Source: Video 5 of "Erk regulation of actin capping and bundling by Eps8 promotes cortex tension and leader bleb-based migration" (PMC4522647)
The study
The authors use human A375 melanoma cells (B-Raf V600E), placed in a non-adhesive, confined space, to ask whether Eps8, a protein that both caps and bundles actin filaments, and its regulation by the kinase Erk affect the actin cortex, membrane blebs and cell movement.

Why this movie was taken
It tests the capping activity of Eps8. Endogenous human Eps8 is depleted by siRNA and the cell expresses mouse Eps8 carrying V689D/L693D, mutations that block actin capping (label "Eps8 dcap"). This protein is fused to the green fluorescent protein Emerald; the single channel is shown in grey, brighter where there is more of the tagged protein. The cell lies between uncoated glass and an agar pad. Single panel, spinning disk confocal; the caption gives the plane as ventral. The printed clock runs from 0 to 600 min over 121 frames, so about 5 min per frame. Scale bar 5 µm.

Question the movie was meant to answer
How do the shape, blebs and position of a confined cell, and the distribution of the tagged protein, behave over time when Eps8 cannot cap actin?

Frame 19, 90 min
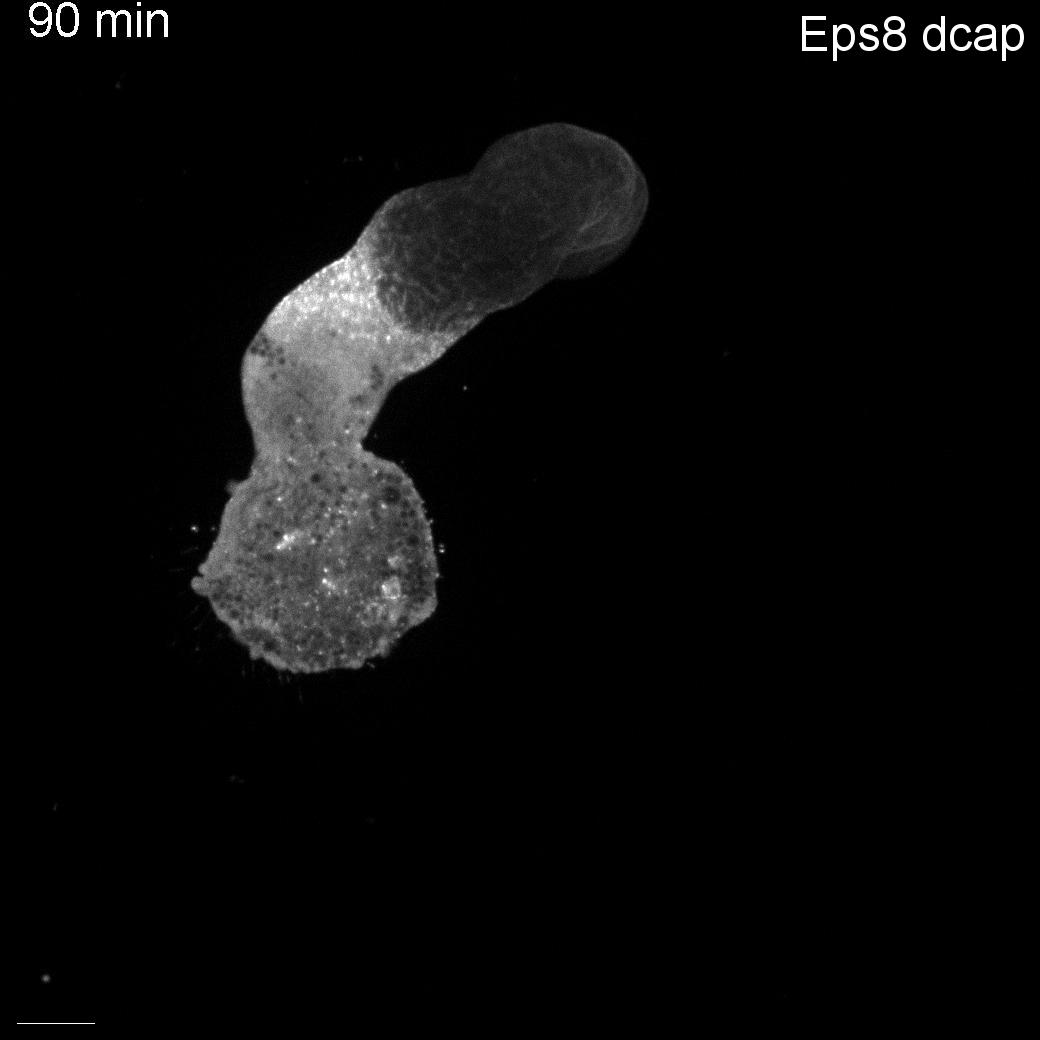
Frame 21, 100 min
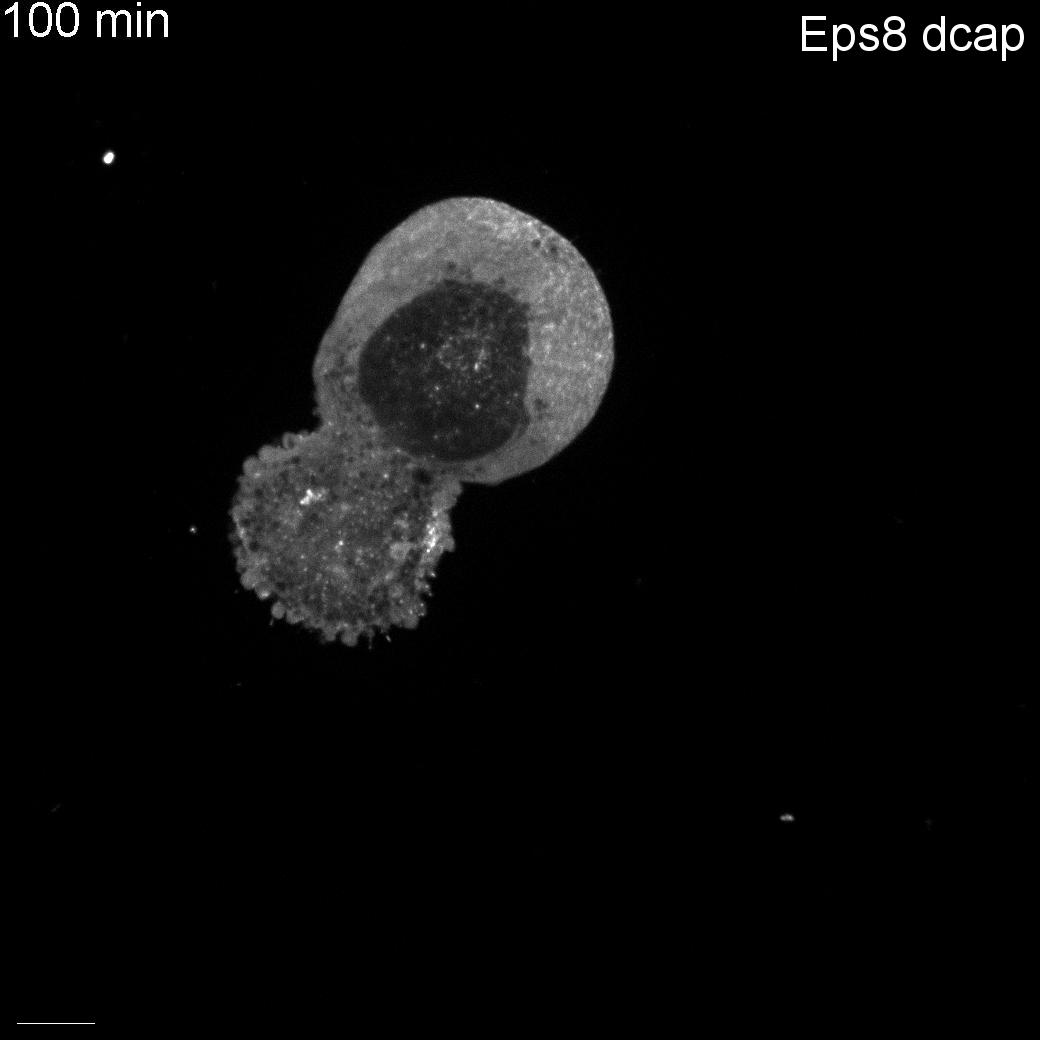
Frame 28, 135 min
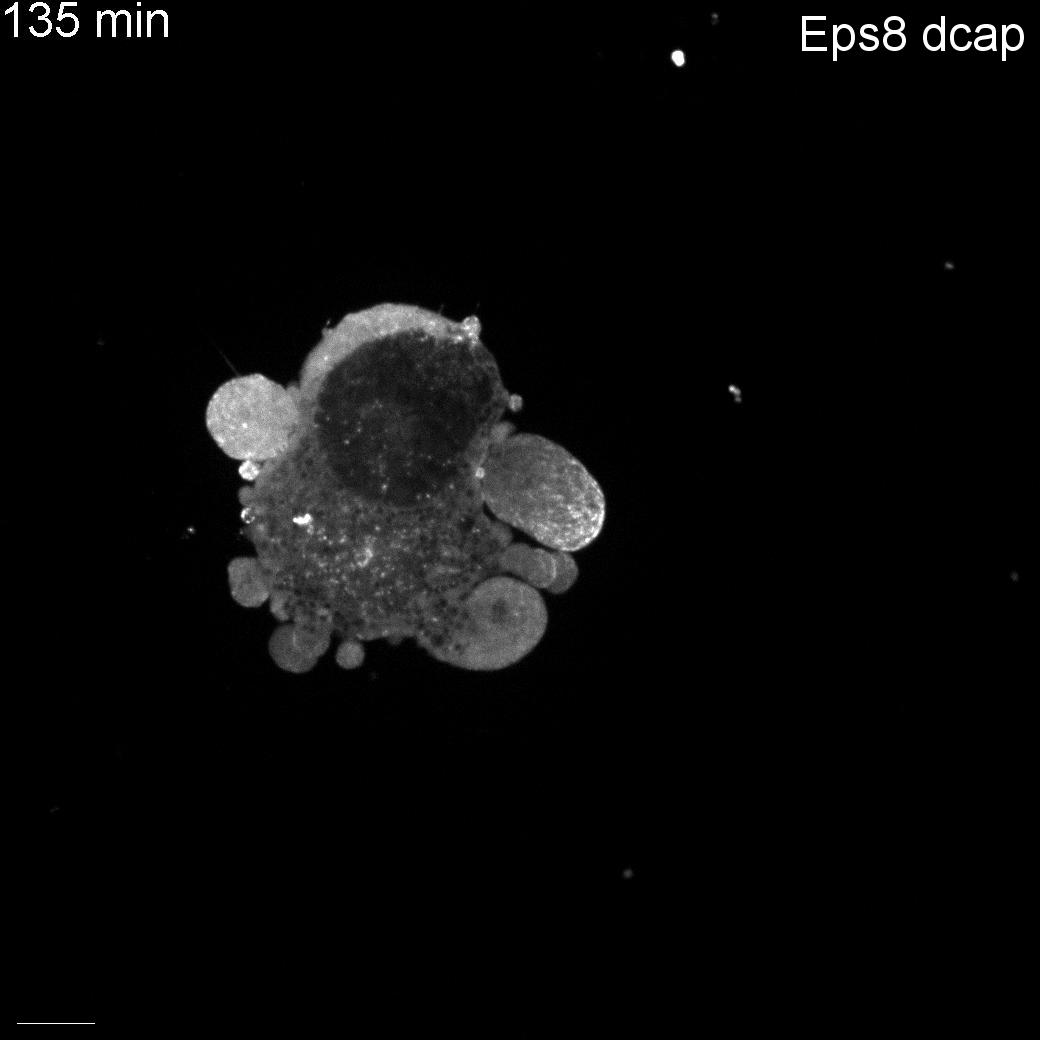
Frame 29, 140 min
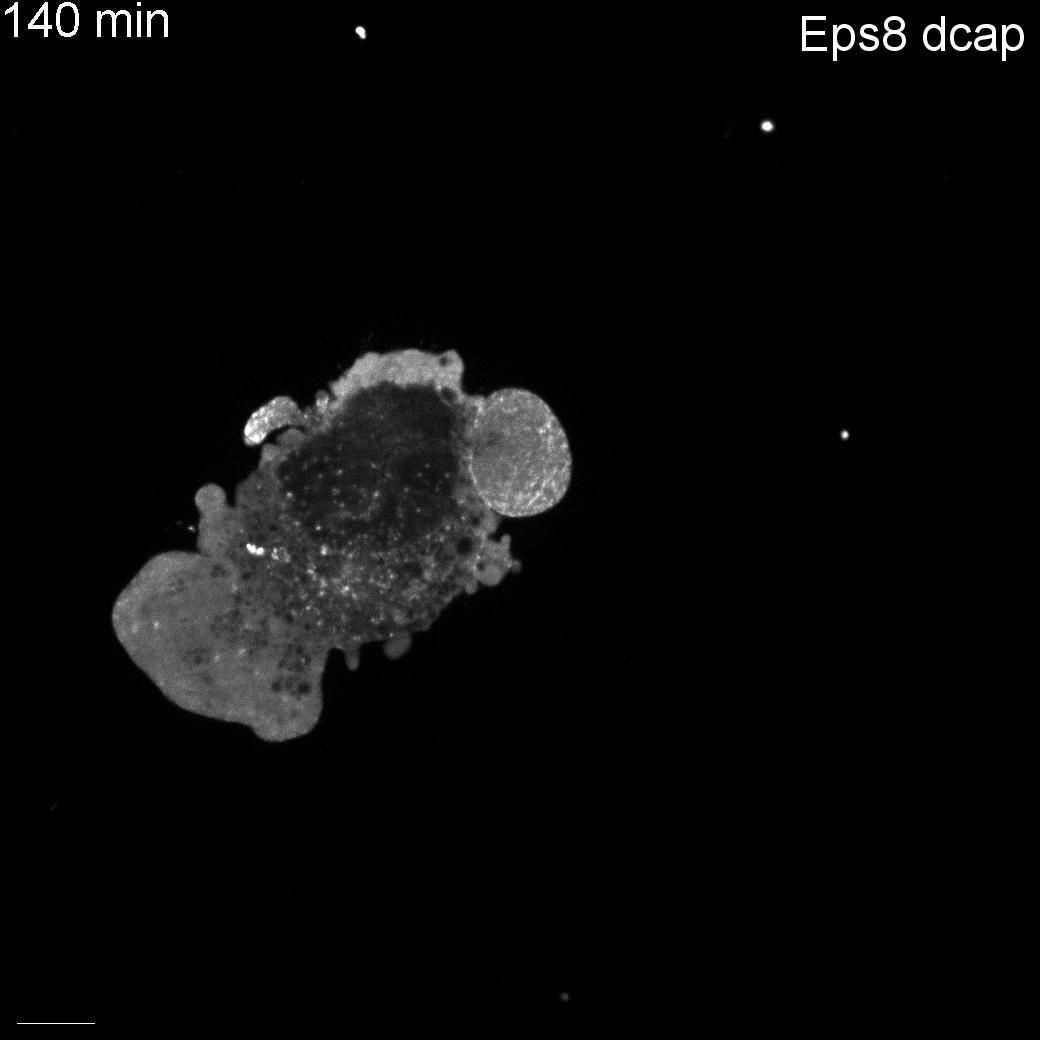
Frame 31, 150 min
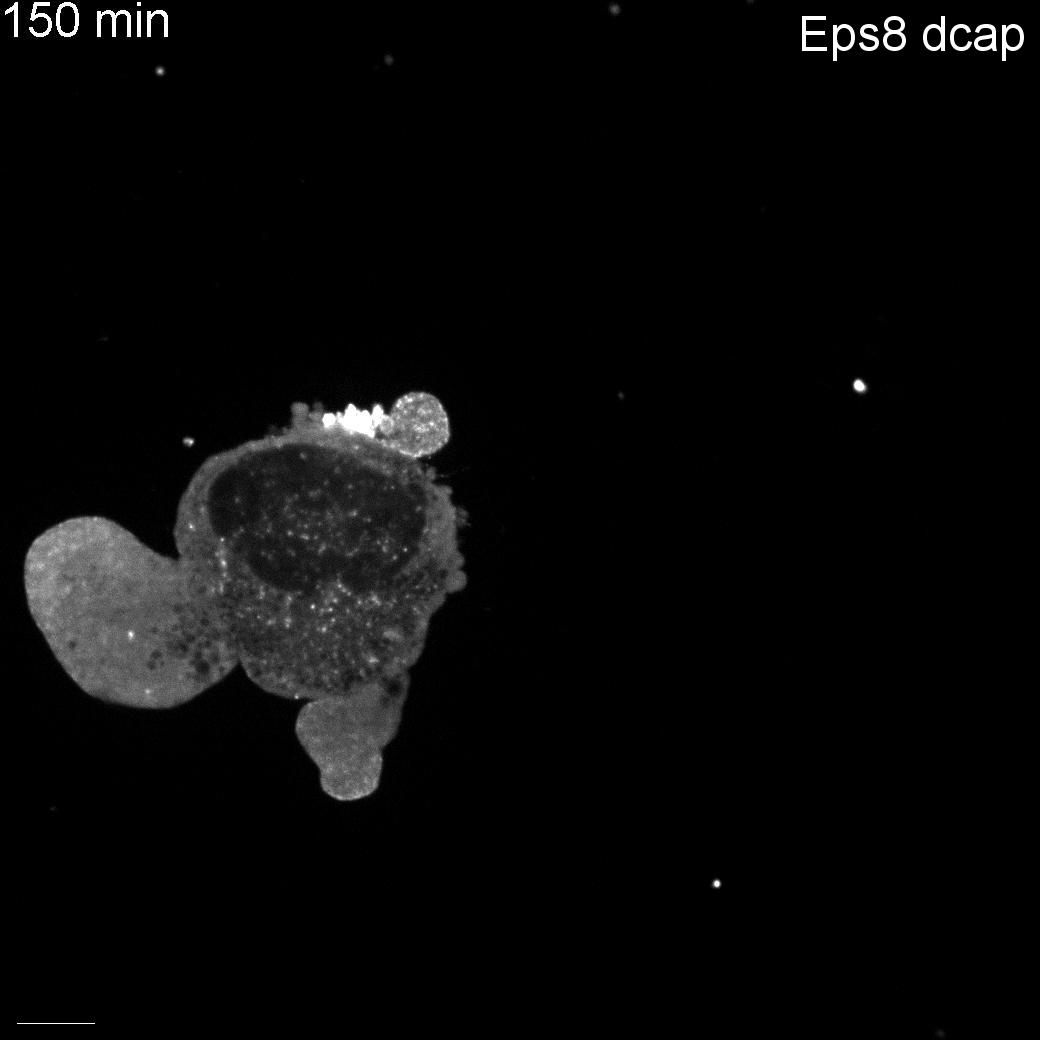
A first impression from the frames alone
The nucleus may act as a leaky piston that divides cytosol into unequal compartments. Seen: cytosol ahead of the nucleus is dim at 90, 255 and 445-460 min, with brighter cytosol behind it. By 100 and 280 min, after the outlet broadens or cytosol surrounds the nucleus, the difference is much smaller. Inference: the nucleus may restrict large proteins more than water, so the new lobe fills with Eps8-poor fluid. It could then transmit pressure forward as a piston. Dim lobes without a nucleus at 20, 85 and 510 min support a thickness alternative, as thin new lobes would also look dim.

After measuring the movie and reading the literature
Dim cell fluid ahead of a wedged nucleus
In one squeezed melanoma cell, bulges that open ahead of the nucleus were often dimmer in a tagged actin-binding protein than bulges elsewhere, but bulges can have dim tips without a nucleus too, so this does not show that the nucleus blocks mixing.

What cannot be settled comes first. The claim needs a volume marker, depth information and a measure of exchange past the nucleus; this single-channel, single-plane movie has none. Nothing measures pressure, so 'piston' is untested.

The brightness difference is real. In this one melanoma cell pressed under agar, the lobe ahead of the nucleus reads 34 against 144 behind at 90 min, 41-61% of the rear at 255-275 min and 36-60% at 440-475 min. The lobe is bright again five minutes after the first event. Both levels occur in one frame, edges are sharp and summed signal does not jump. At 90 and 270 min nucleus and front lobe are hard to tell apart.

Across 66 lobe readings, those backed by the nucleus without earlier cytosol ahead had median 0.36 (n=19), nucleus-free lobes of similar width 0.82 (n=40), and nucleus-backed lobes with cytosol already ahead 0.69 (n=7). The nucleus-backed lobe was dimmer in 8 of 8 frames holding both kinds. The lobes at 20 and 85 min that the first reader called nucleus-free have the nucleus at their base. In one long episode the front stayed low from 440 to 505 min and recovered by 520 min.

Several results count against the nucleus as cause. Classes were not scored blind and come from about six episodes in one cell. Before 245 min the contrast is weak, and a nucleus-backed lobe at 80 min read 0.82. My regions had missed small dim nucleus-free tips: re-measured, 6 of 12 late frames contain them, and at 525 min the two ends were equal. In Video 1 the bleb fades from 39 to 10 or less while the nucleus stays in the body. Fig 5 supplement 1 shows a dim cap beyond a cortical crescent in a bleb of the same mutant, with no nucleus in the bleb, in two planes. A nucleus is therefore not needed for a dim tip; at most it may deepen or prolong one.

The source paper reports a diffusion barrier at the bleb neck and an average mutant profile nearly flat to the tip, and I found no nuclear barrier in it. The nucleus as a piston is known from a review I opened; the Petrie papers behind it were not available.

Verdict: a confirmed brightness difference, associated with nuclear position in one cell; thin or newly made tips are at least as likely as a leaky nuclear plug. Eps8 imaged beside an inert volume dye in z-stacks every few seconds would decide.

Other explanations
1. Thin lobe or tip filling only part of the optical section (about 30%). For: single plane, no volume marker; Video 1's tip fades to 1-10 units without a nucleus. Against: nucleus-free lobes of similar width are bright in the same frame (260 min: 1.21 at 88 px vs 0.44 at 106 px); sharp edges. Width does not measure height.
2. New tip membrane not yet carrying cortical Eps8, or slow transport along a bleb, with no role for the nucleus (about 30%). For: arcs of old cortex in the dim lobes; Fig 5 supplement 1 shows a dcap bleb with a dim cap beyond a bright crescent in both planes and no nucleus in the bleb. Against: deficit of over 60 min at 440-505 min, unless the tip keeps renewing.
3. The dim region is partly nucleus or nuclear herniation (about 7%). Possible at 90 and 270 min; against at 440-475 min (front 25-34, nucleus 10-20).
4. Bleaching, gain or focus artefact (about 3%): both levels coexist in one frame.

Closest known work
PMC4522647 (source, opened): slow exchange between leader bleb and body, at the neck and not the nucleus.
PMC12867410 (review, opened at matching passages): nucleus as a piston that pressurizes the front in confined or 3D migration, citing Petrie 2014, 2017 and Lee 2021. Left as new if true: a protein-poor lobe ahead of a nucleus in a non-adherent blebbing cell.
PMC5223602 and PMC5248932 (Petrie): tried, not in the open collection, so whether they already tested diffusion past the nucleus is unknown. PMC7793582 (Lee): not opened. PMC8253594, PMC13364714: openings of abstracts only.

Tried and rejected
Exposure or splice artefact: none found in summed signal. Defocus: not supported by edge widths. Width as explanation: widths similar, but height unknown. Concentration behind the nucleus, expected from filtration: 136 in another lobe at 85 min vs 144 behind at 90 min, too small to decide. Video 9: bleb colour index falls 0.55 to 0.18 in about 10 s while the body does not rise (0.09 to 0.04), so bleaching may contribute; no exchange rate claimed. Late nucleus-free ROIs had snapped onto bright parts; re-measured in a check, which weakened the claim. My earlier statement that no nucleus is needed for dim lobes only outside this movie was too narrow: nucleus-free dim tips occur here too. Pre-decoded frames of Videos 4, 6, 7 (four each) show no nucleus-filled outlet.

